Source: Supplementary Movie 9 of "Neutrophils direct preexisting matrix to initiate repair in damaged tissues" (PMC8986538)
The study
The authors tag the extracellular matrix on the surfaces of internal organs in living adult mice, injure the organ at a separate site, and follow the tagged matrix and the cells around it during repair.

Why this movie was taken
It is part of the live imaging of myeloid cells after injury. The mouse is Lyz2Cre;Ai14, so cells of the myeloid lineage express tdTomato (red). Matrix was tagged locally with the dye NHS-FITC (green). Tissue was taken 24 h after injury, and according to the methods time-lapse samples were embedded in agarose and kept at 35 °C under a fluorescence stereomicroscope. The tissue is most likely peritoneum, but the published captions of Movies 8-11 seem to be out of order, so liver cannot be excluded. The caption mentions collagen second-harmonic signal in magenta; none is evident in the frames seen. The clock runs from 0:00:00 to 0:10:05 (units not labelled; read as h:mm:ss, about 10 min). Scale bar probably 50 µm, as in the time-lapse captions.

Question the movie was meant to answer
How do myeloid cells and tagged matrix behave over time near an injury, and is there any relation between them?

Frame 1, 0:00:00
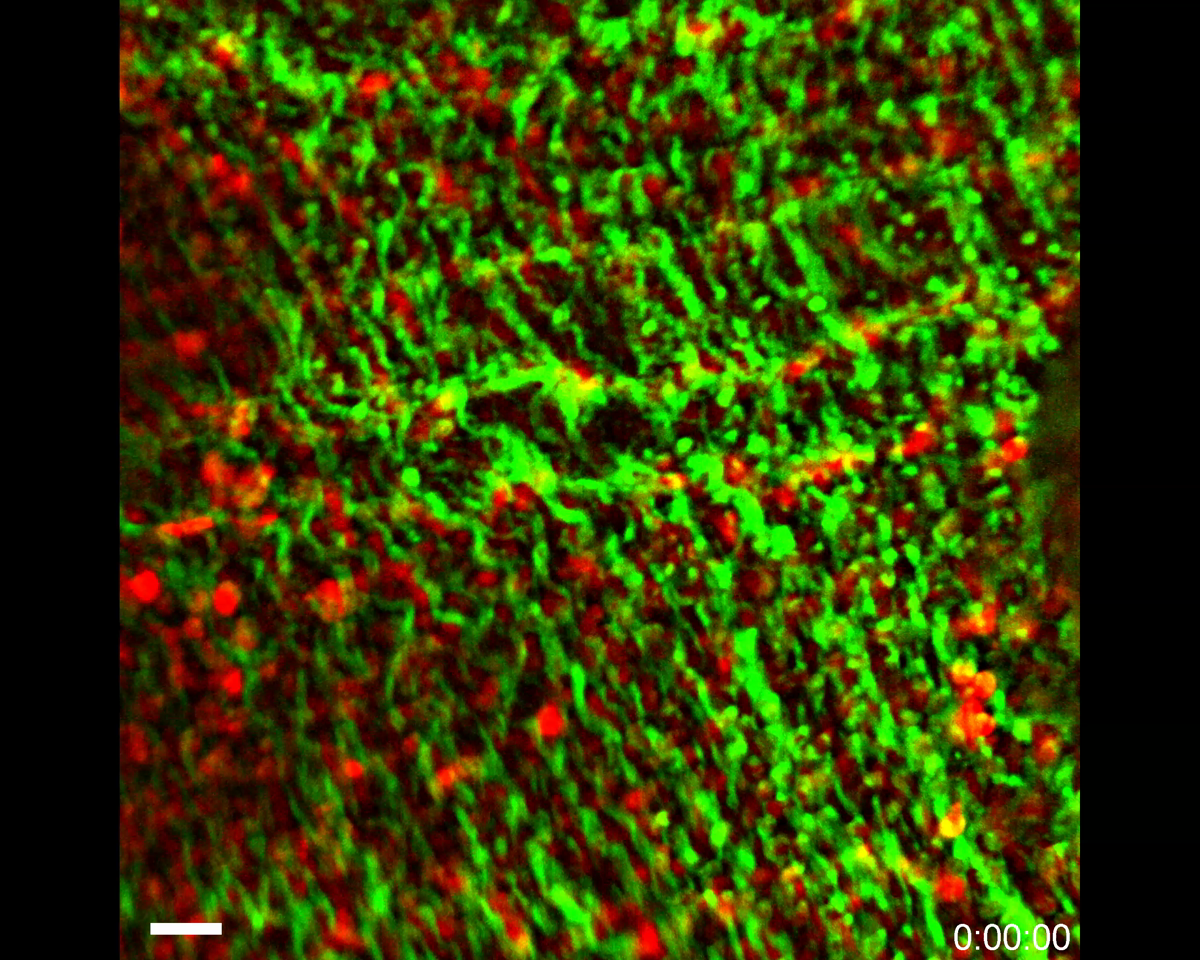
This is the surface of an internal organ, probably peritoneum, a day after injury. A mesothelial layer normally covers a thin fibrous matrix here, with resident macrophages in and around it. Injury signals draw in neutrophils, then monocytes, which clear debris and can degrade, engulf or pull on matrix. Lyz2Cre is active in all these cell types, so tdTomato says "myeloid" without separating them. Its absence is weaker evidence: in peritoneal inflammation, a sizeable share of recruited macrophages escape this Cre for another floxed gene [PMC4161449]. NHS-FITC bonds to exposed amines on proteins, so it marks matrix already present at tagging, and possibly cell surfaces reached by the dye; any later change in its position reflects movement of old material, not new synthesis.

At this moment the tissue is already heavily populated by myeloid cells. Brightly labelled, mostly rounded cells sit singly and in clusters, among many dimmer ones that are probably deeper or express less reporter. The tagged matrix keeps a fibrous order, with strands running roughly parallel over much of the field, but toward one margin it is broken into short pieces and rounded grains. That could be fragmentation, or fibres seen in cross-section or patchy tagging. Some myeloid cells there overlap FITC, which could mean uptake, attachment or simply stacking in depth. Whether cells crawl, carry matrix or move with it needs the next frames.

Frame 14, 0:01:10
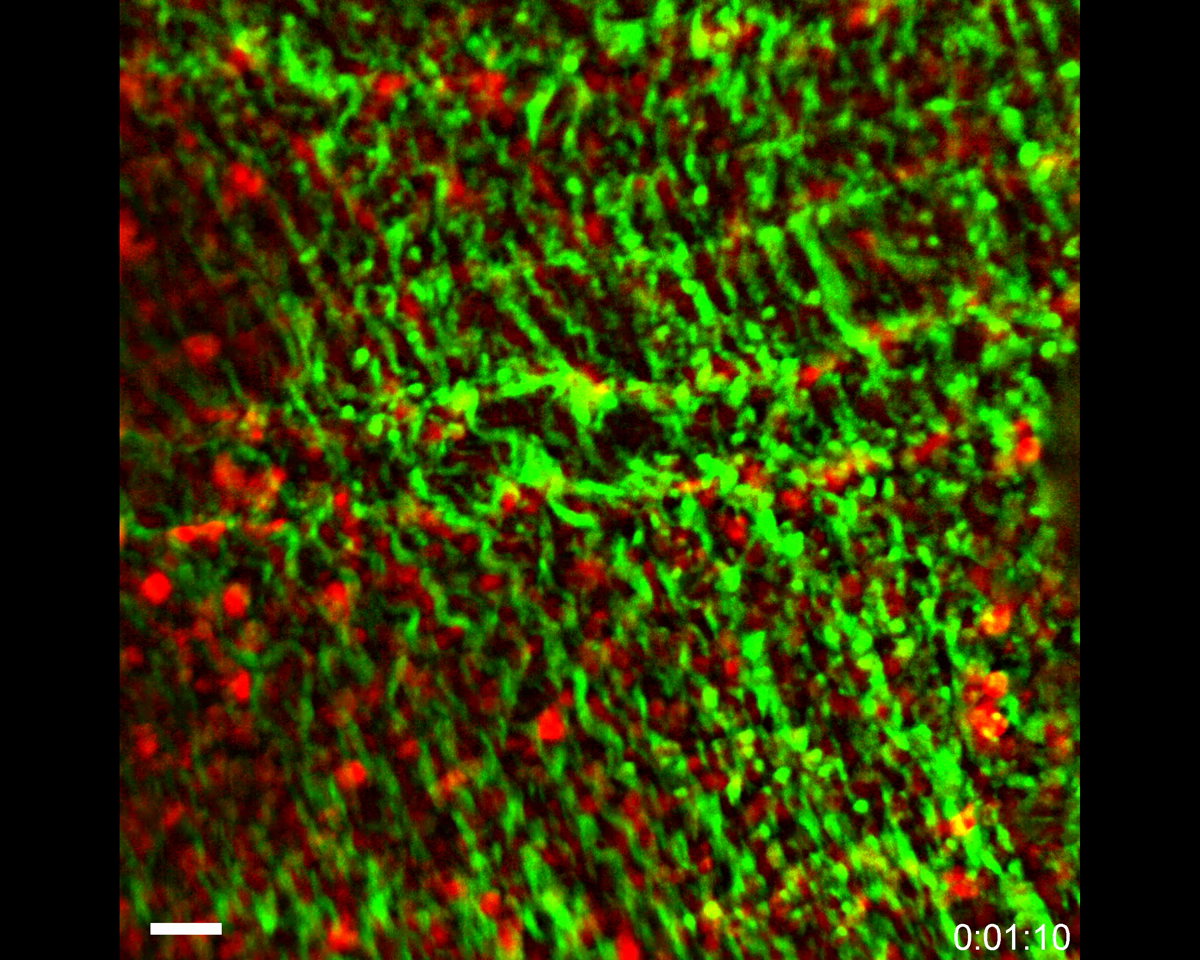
The tagged matrix now separates into two populations: an anchored fibrous network and rounded bodies that change place within tens of seconds. The thick strands keep their branching and spacing and shift with neighbouring myeloid cells, by about 10 µm in the upper field but hardly at all among the lower central strands, so the tissue is probably being displaced and slightly sheared. Against these strands, one rounded FITC body sits on a thick fibre for about 20 s and then is gone; another later arrives at the same fibre's edge. Many grains are therefore not cross-sections of fixed fibres.

If the scale bar is 50 µm, many of these bodies are about 8–11 µm across, close to leukocyte size. They could be cells carrying engulfed or attached matrix, FITC-labelled cells, or loose fragments in surface fluid. Some look mixed with tdTomato, but most show little, so myeloid carriage is possible but unproven. The large bright myeloid cells mostly hold their places among their neighbours.

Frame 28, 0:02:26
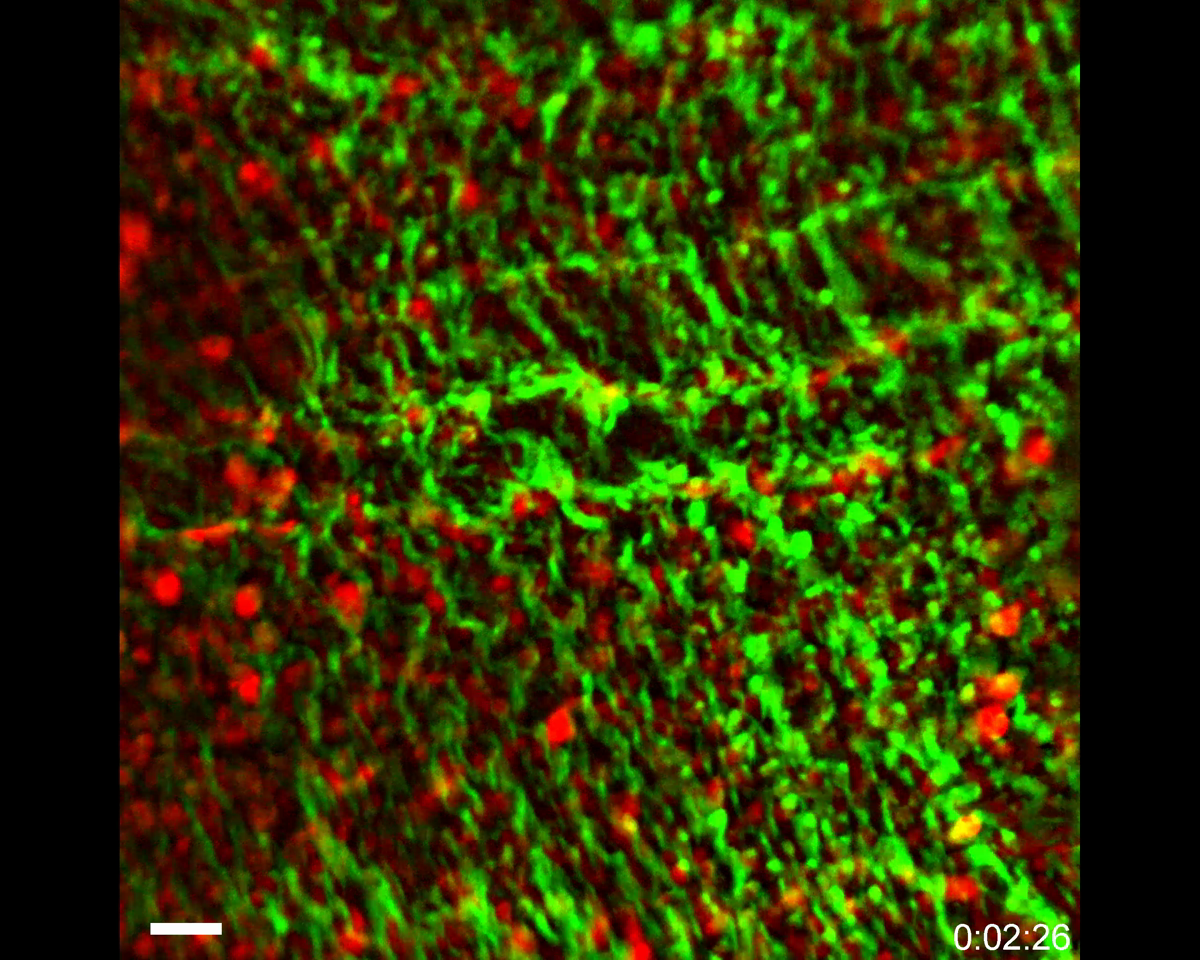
The loose FITC bodies keep rearranging while the anchored matrix holds. Around the upper strands individual bodies come and go, but their number falls only slightly. One body at the edge of a thick strand stays through the whole interval, more than a minute, so lasting adhesion or trapping is likely for some. Most others are still within about 4 µm of their place in the next image, 5 s later, but have no match there after a minute. Such modest steps allow active crawling, slow drift in surface fluid or movement in depth; they do not favour drift.

The large myeloid cells and the strands shift together by roughly 6–8 µm, again as passive displacement, and no large cell clearly crawls. The dimmer, smaller myeloid cells behave differently: they lose their arrangement within about half a minute while strands in the same area stay in place, so some probably move, although movement in depth is possible. Overlap with FITC is unstable in some large cells: one near the margin loses the FITC spots over it, as expected if bodies were passing above it. A myeloid cell farther along that margin stays double-positive throughout, making it a better candidate for bound or engulfed matrix, though stacking in depth remains possible.

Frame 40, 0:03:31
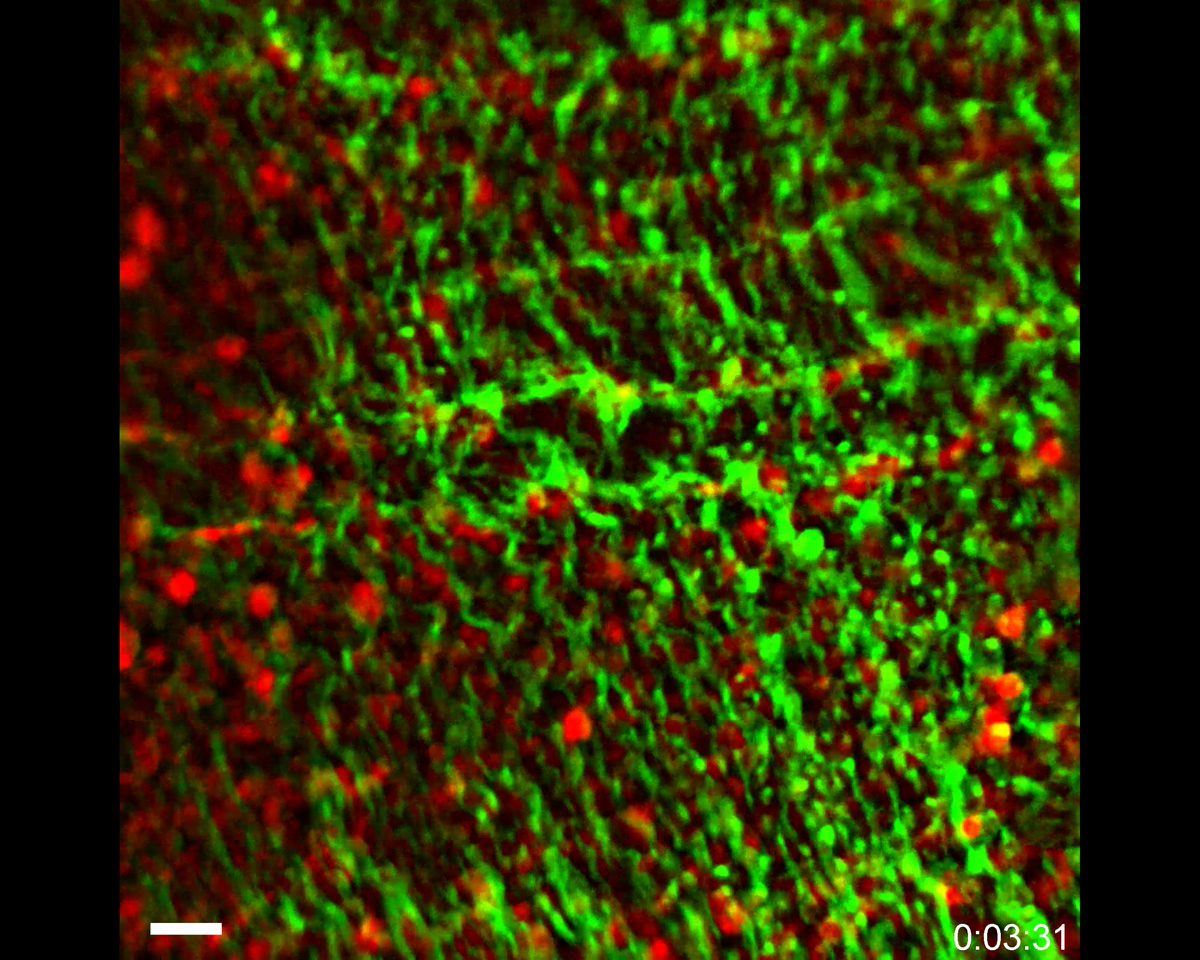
The best candidate for a matrix-carrying myeloid cell now looks less convincing. Near the margin, the cell that was double-positive through most of its body becomes predominantly tdTomato-positive over about a minute, with FITC left mainly at its rim. Digestion of an engulfed load would not normally clear it this fast. Bound material shifting or detaching, the cell rotating, or FITC bodies leaving the space above or below it fits better, though a change in focus could contribute. A neighbouring myeloid cluster gains a bright FITC spot over the last 20 s or so, which may be a new contact but is too brief to call uptake.

The large myeloid cells and thick strands again shift together, by roughly 8–12 µm, so passive displacement explains most of their motion. A large FITC clump on a strand moves with them for the whole minute, so it is probably anchored. Smaller bodies keep turning over between the fibres, and no directed crawling of large myeloid cells or pulling on matrix is evident.

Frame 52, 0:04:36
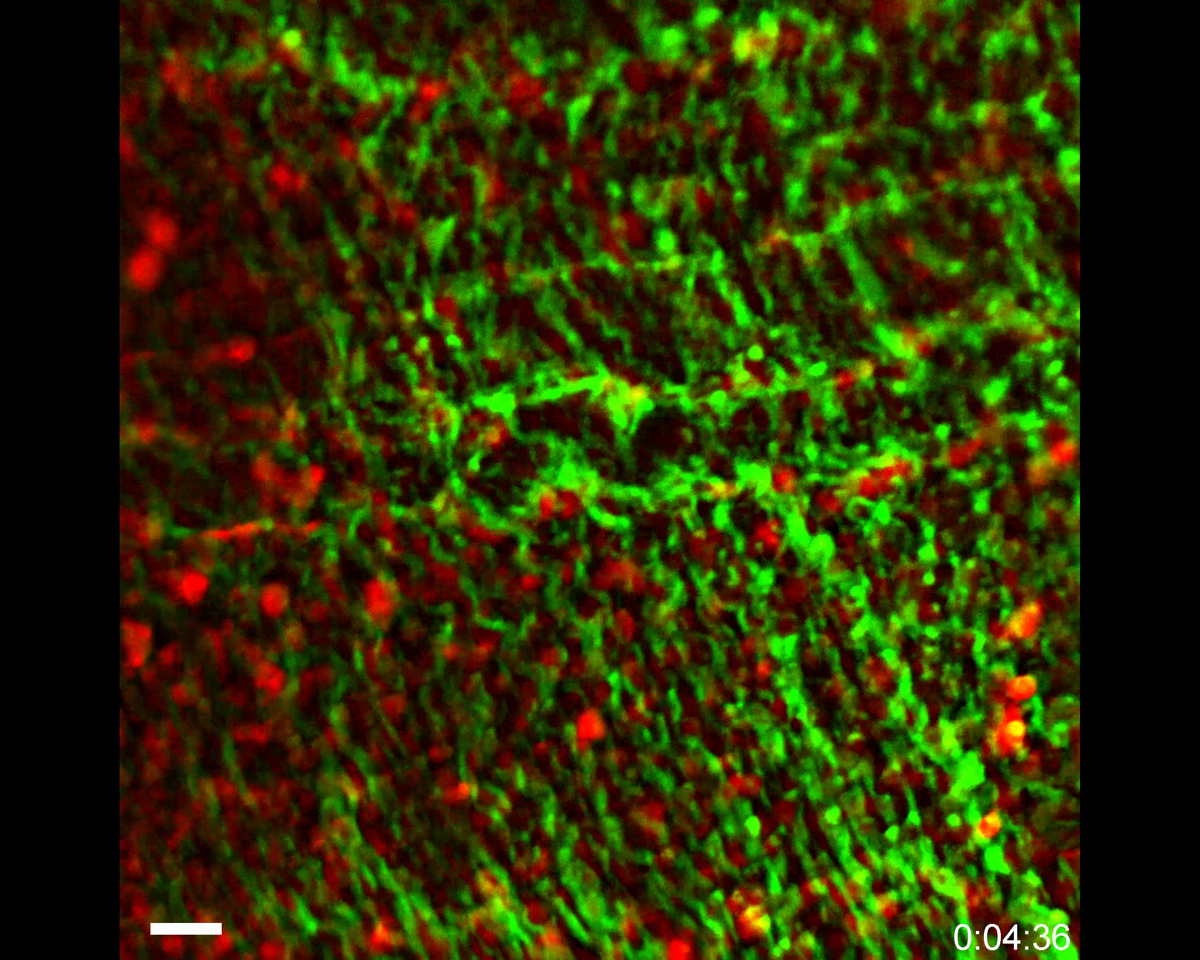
A FITC-bearing spot stays with one myeloid cell, the best sign so far of a lasting association with tagged matrix. In the cluster near the margin, the spot I called a new contact persists for the whole minute, moves with its cell and brightens while the FITC around it fades. Attachment or engulfment is now more plausible; a loose body lodged against the cell, or a fragment stuck to a fibre just above or below, would also travel with it. The neighbouring cell that had seemed to lose its FITC regains some, so that loss was reversible, which suggests a moving overlap or changing focus rather than digestion. Another myeloid cell above the cluster becomes more elongated and more FITC-positive, possibly through spreading or a new overlap.

On the FITC-poor side, a moderately bright myeloid cell goes from a triangular to a more compact outline while nearby fibres keep their form, so it probably changes shape without leaving its place. Strands and most large myeloid cells again drift together by about 8–10 µm. Loose FITC bodies keep turning over, and fewer are distinct between the strands nearest the margin by the end, though slight defocus may hide some. No directed crawling or matrix pulling is evident.

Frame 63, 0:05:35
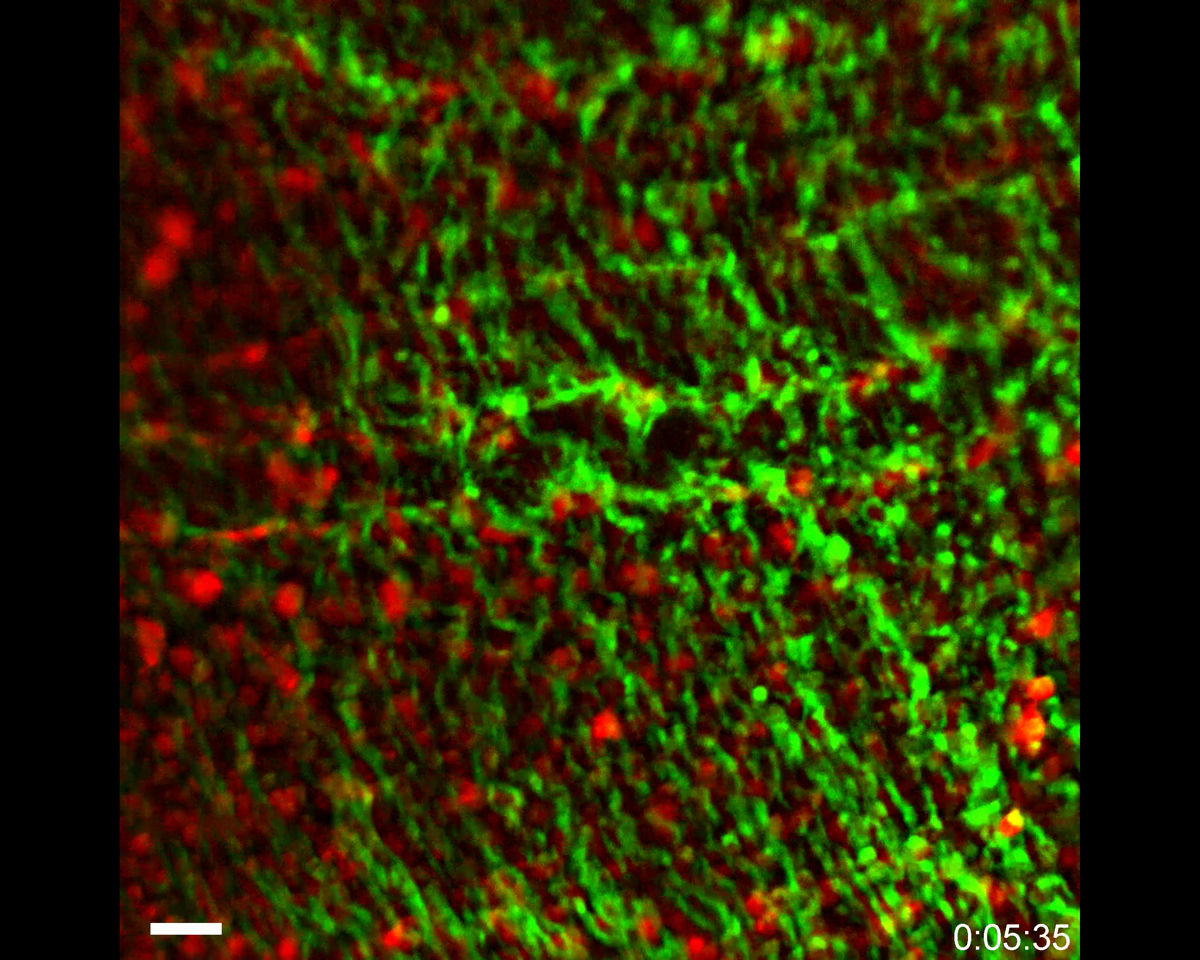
The myeloid cells' contact with tagged matrix looks mostly changeable this minute, which weakens the case for stable uptake. In the marginal cluster, the bright FITC spot I favoured as lasting breaks up into smaller, dimmer patches after about two minutes on its cell, though some double signal stays throughout. The elongated cell above becomes more compact and loses most of its FITC, so its earlier gain was probably a passing overlap or brief contact. A third double-positive cell keeps its FITC but ends with it concentrated on one side. This fits a particle held at the surface or in one compartment, or a neighbouring fragment stacked over that edge.

Loose FITC bodies among the strands are no fewer than a minute ago, so their thinning has not continued. One stays beside a fibre for about 10 s, consistent with brief trapping. Strands, their anchored clump and the large myeloid cells shift together by roughly 9–12 µm; the tissue is displaced, and no large cell clearly crawls or pulls matrix.

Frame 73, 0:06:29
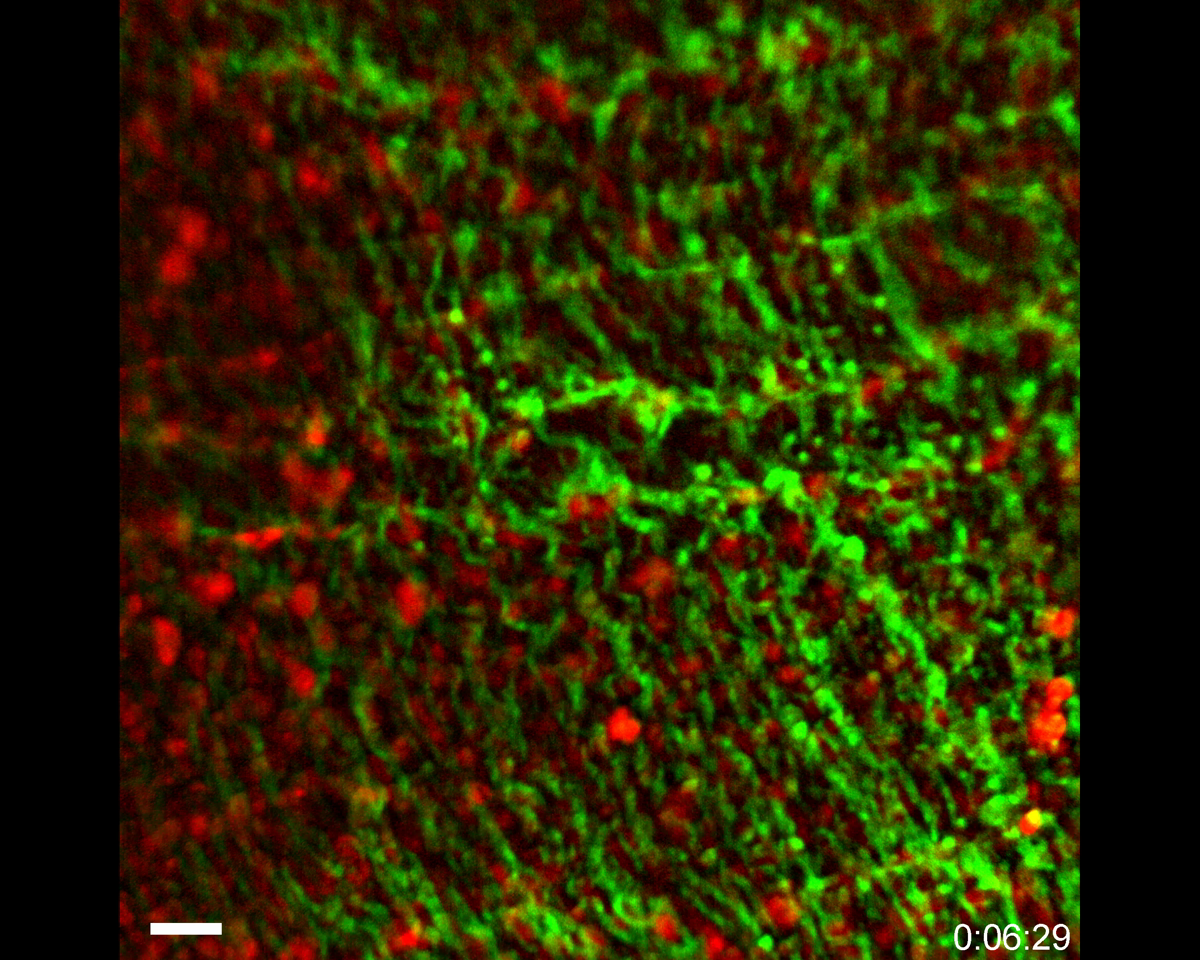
One myeloid cell near the margin keeps its FITC on the same side for the whole minute. It travels with the tissue while loose bodies pass, making it the strongest case so far for lasting association. A fragment bound to its surface or held in one compartment would behave this way, as would a tagged piece of matrix stacked over that edge. No engulfment step is visible. The cluster above stays mainly tdTomato-positive with faint, changing FITC patches, so contact there still looks unstable.

The rounded FITC bodies also differ in attachment. One small body beside a fibre, far from the marginal cells, persists throughout and shifts with its surroundings, so it is probably adherent or trapped. Most others come and go between the strands within tens of seconds. The FITC mass beside the marginal cells looks more broken by the end, but slight defocus prevents reading this as degradation.

Strands and large myeloid cells shift together by about 10–12 µm, so directed crawling or pulling remains unsupported for these cells.

